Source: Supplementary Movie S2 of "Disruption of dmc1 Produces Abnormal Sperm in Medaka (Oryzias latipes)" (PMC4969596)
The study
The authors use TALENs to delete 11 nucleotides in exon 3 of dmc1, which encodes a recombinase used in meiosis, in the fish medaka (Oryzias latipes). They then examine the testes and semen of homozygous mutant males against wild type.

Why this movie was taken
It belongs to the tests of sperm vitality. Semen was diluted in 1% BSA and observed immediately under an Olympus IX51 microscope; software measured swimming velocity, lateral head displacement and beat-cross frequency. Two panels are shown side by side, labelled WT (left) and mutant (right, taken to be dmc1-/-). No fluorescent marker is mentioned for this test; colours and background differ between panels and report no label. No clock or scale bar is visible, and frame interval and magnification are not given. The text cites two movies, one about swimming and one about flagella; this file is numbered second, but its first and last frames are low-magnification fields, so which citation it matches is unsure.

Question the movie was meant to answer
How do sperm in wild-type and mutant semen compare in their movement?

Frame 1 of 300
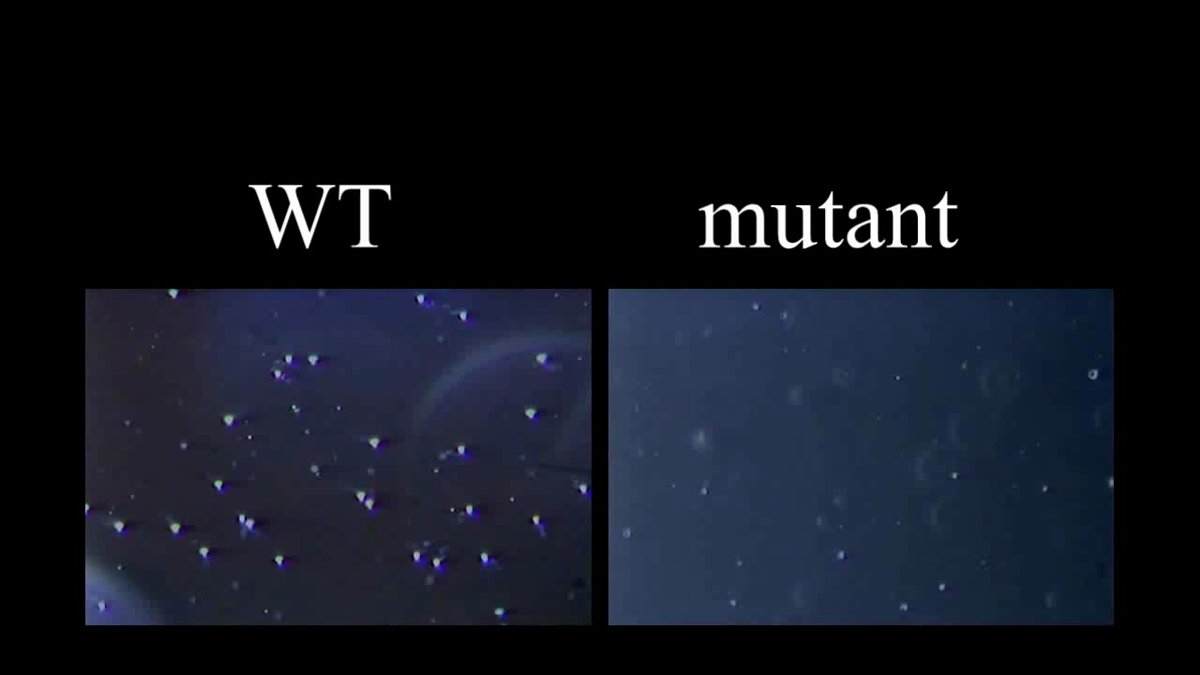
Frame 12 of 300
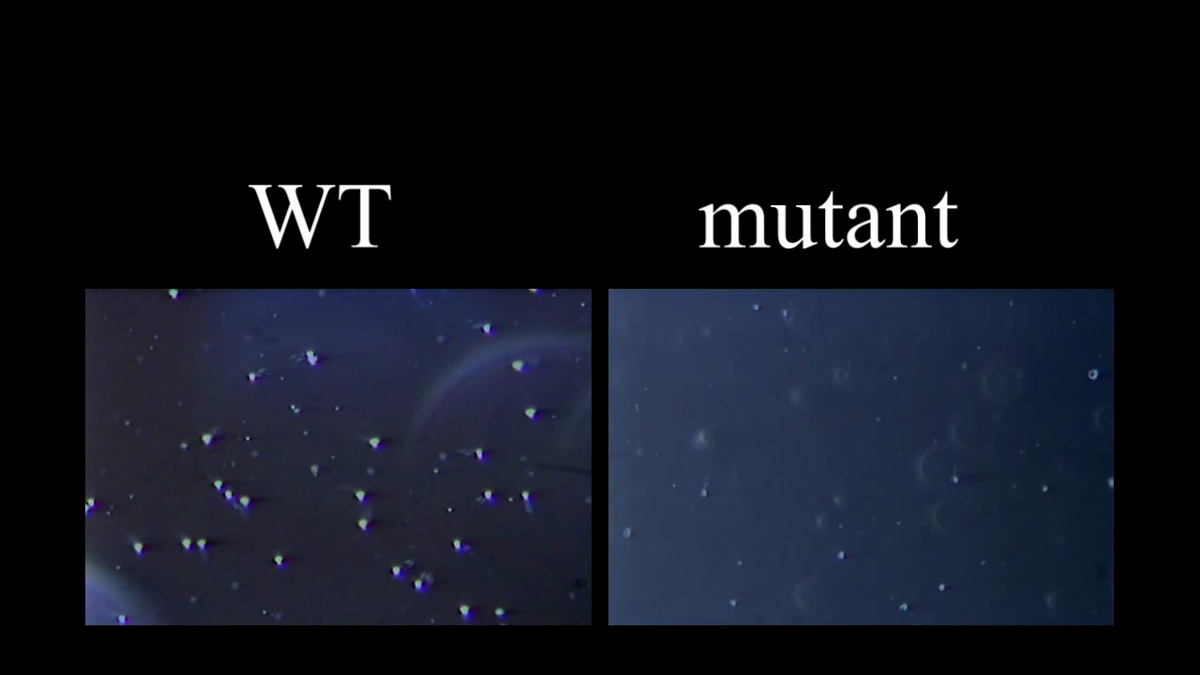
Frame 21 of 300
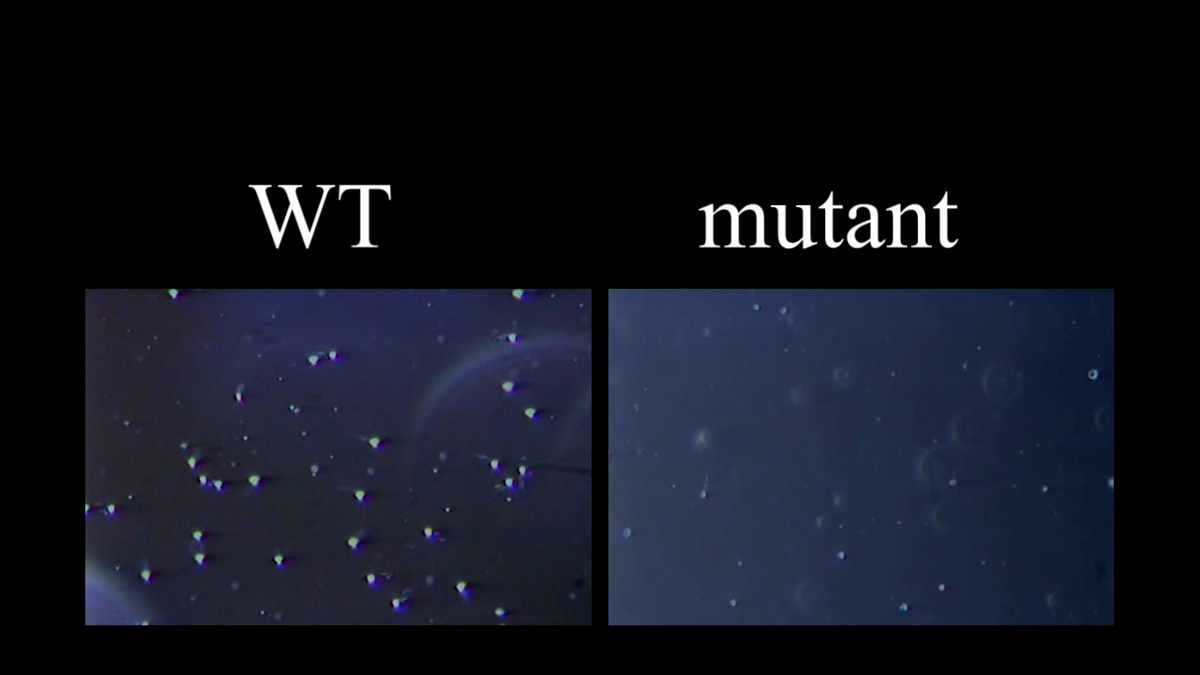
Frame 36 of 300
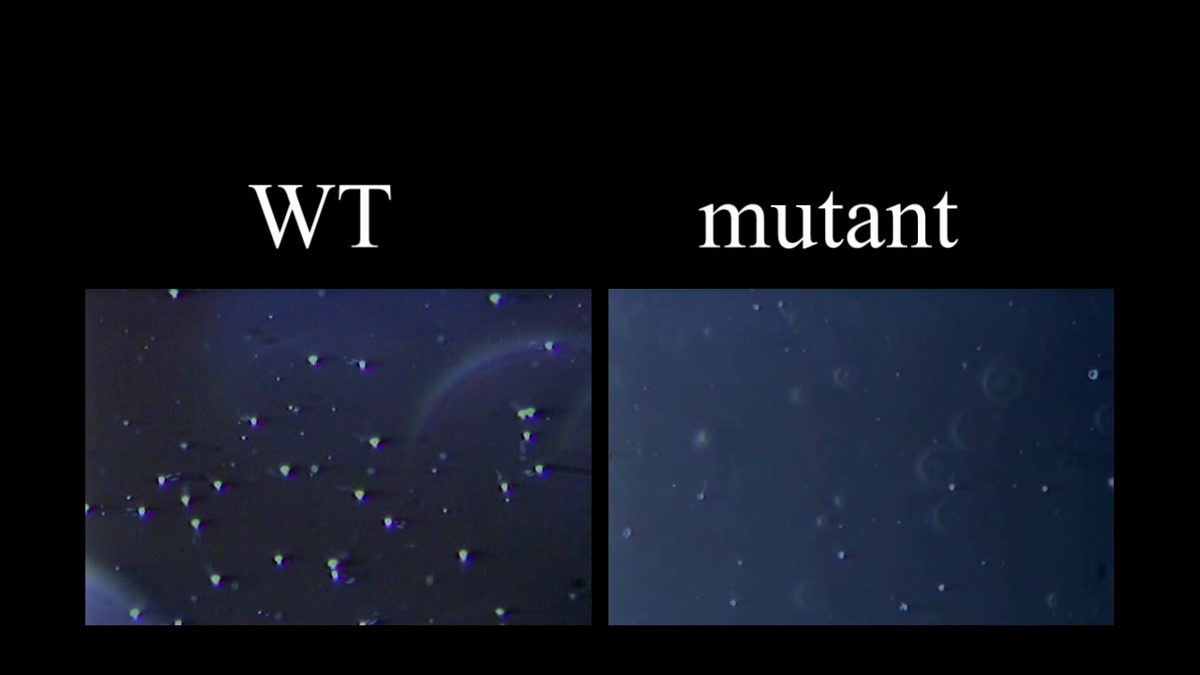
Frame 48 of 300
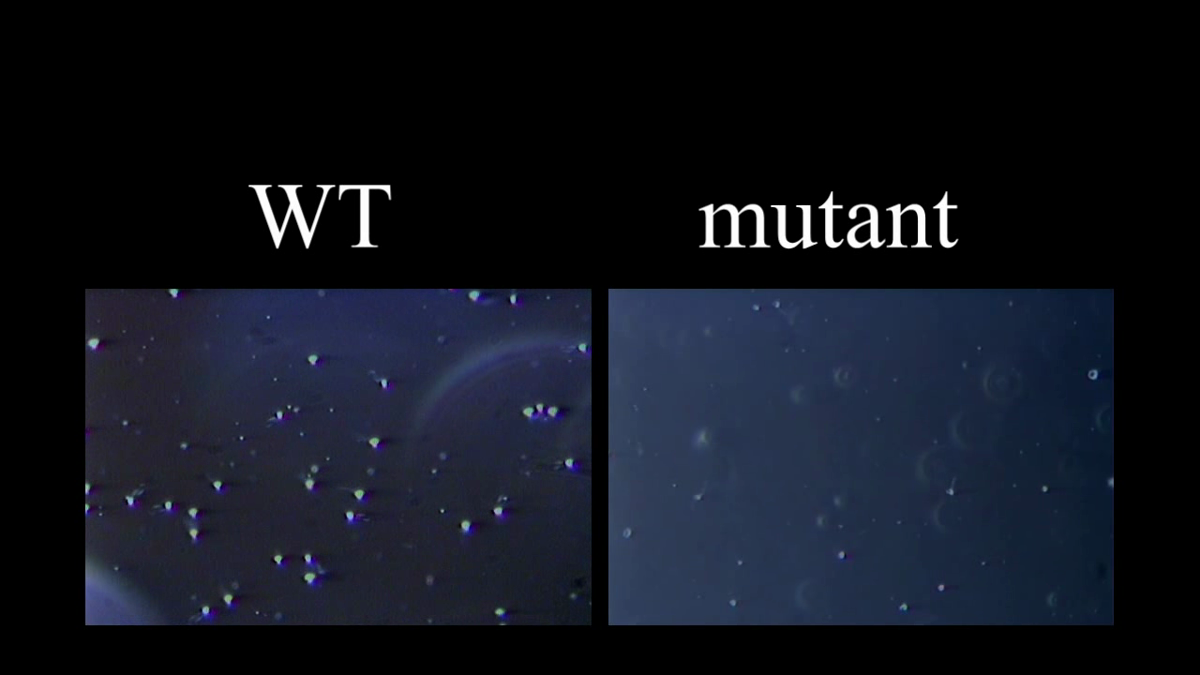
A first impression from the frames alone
The slower mutant cell travels no farther than passive specks do in the other sample, so its motility is less secure than the notes say. The notes infer weak swimming because mutant neighbours stay fixed. In the wild-type panel, bodies stuck to the glass also stay fixed while free specks drift 3-5 head-widths. The slower mutant cell's net travel is about 5 head-widths, mainly leftward and slightly downward: similar distance and direction to that drift, though in a separate preparation whose flow need not match. Fixed neighbours are therefore not a sufficient control. Reorientation with the tail behind still favours some thrust, but a tailed body can also turn in shear. The faster cell, at about 11 head-widths, exceeds this passive range and is the better case. The count of motile mutant sperm may be one or two rather than three.

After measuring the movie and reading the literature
Slow mutant sperm probably swims, not just drifts
One slow tailed sperm from a mutant fish ends up only slightly farther away than debris drifting in the normal sample, but it follows a zigzag that none of 12 drifting specks shows and keeps its tail behind, so it is more likely swimming weakly than drifting, though no tail beat is visible.

The question is whether the slower tailed cell in the dmc1 mutant panel swims or is carried. Two limits come first. No beat can be resolved on this cell, although the same measurement finds a 35-frame wobble on the fast one. And the in-focus specks beside it jitter as little as stuck ones, so no free tracer marks the flow at its place and depth.

The first reader's comparison is broadly right. The cell ends 44 px from its start, left and down. Wild-type debris drifts about 35-40 px, left and slightly down, while other specks there stay fixed. Fixed neighbours alone are a weak control.

The doubt drawn from this is not supported, because net distance discards the shape of the path. The cell goes down, left, down and left again. Its straightness is 0.77 and its heading spans 115 degrees; 12 drifting wild-type specks, measured the same way, have straightness 0.97 or more and span at most 61 degrees. That null comes from another preparation. The tail stays within 45 degrees of directly behind in 96% of frames and never leads, better than 97% of time-shifted comparisons. Its turning reverses sense, which a steady shear would not produce (established mechanics).

Nor is there sign of a common flow. None of 89 tracks in the mutant panel shows the wild-type drift. The fast cell's velocity does not correlate with the slow cell's, and the third tailed cell leaves up and to the left. Two bodies that move rightward, against the slow cell, are imperfect tracers: one may be self-propelled, the other lies at another depth. Local unsteady flow, or a tail dragging on glass, remains possible.

The third cell is less secure than the fast one: it is followed for 76 frames, its path is as smooth as drift, and its tail test is uninformative. It does move at about twice the wild-type drift, in another direction. So three travelling tailed cells are seen; for the slow one, swimming is inferred at about 82%.

If wild-type speed is set to the published 65.5 µm/s, the slow cell moves at about 6 µm/s against a published mutant mean of 12±4, assuming equal scale and frame rate.

Movie S1 shows why the caution matters: shared drift carries some bright mutant bodies, while 8 of 28 bright tracks clearly exceed it. A review already warns of drift in such tests. Weak, irregular swimming is what the authors report; the finding is ordinary.

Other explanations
1. Passive drift by bulk flow (the reader's suggestion), about 7%. For: net distance and broad direction match WT drift, and Movie S1 shows drift in a mutant sample. Against: path shape outside 12 of 12 drifters, no matching drift among 89 mutant tracks.
2. Tumbling in shear or local unsteady flow, about 5%. For: no tracer at its exact depth; a tailed body can turn in shear. Against: a steady shear turns one way only (established mechanics); this turn reverses and the tail stays behind.
3. Tail dragging on the glass in a flow, so that it trails passively, about 5%. For: would keep the tail behind with no beat; speed dips to about 1.3 px/12 frames near frames 110-135. Against: needs a flow that changes direction by over 100°, which no other body shows. A beating cell that sticks briefly would give the same dip and would still be motile.
4. Stage drift, frame repeats or compression, about 1%. Against: fixed neighbours move about 1 px.

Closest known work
Nearest opened: PMC8224341 (passages), a review of sperm assessment from fish to primates: lists 'potential drifting' and exclusion of static sperm among CASA settings to standardise, and says immotile sperm pushed by others get recorded as motile. Same caution; no dmc1 or medaka test.
PMC4969596 (source, opened): same cells, slow irregular swimming in a minority; no drift comparison found.
PMC9951666 (passages): ide sperm sticks to glass and BSA raises the motile percentage; relevant to fixed neighbours, though the medaka semen was already in 1% BSA.
PMC9546881 (passages): CASA simulation with an immotile class; drift only as a model coefficient set to zero.
PMC11816302, PMC6355034: search hits, not opened.
Left as new: only the path-shape test of one cell in this movie.

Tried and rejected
WT-like bulk drift in the mutant S2 panel: no match in 89 tracks. Shared fluctuating flow: slow and fast cell velocities uncorrelated. Beat on the slow cell by lateral wobble: not found, with the fast cell as positive control. Nearby specks as free tracers: jitter matches stuck specks, so a weak control. Tail-behind test on the third cell: uninformative (28% of shifts do as well); its path (straightness 0.96, heading range 32°) is as smooth as passive drift, so its motility rests on speed and direction. The mobile tailless speck at (897,377) runs about 30 px downward in the last 40 frames and may itself be self-propelled, so it is not a clean tracer. Weak tracks over 10 px in the mutant panel are mostly ring fragments, possible noise or confusions with the fast cell, and were not counted.

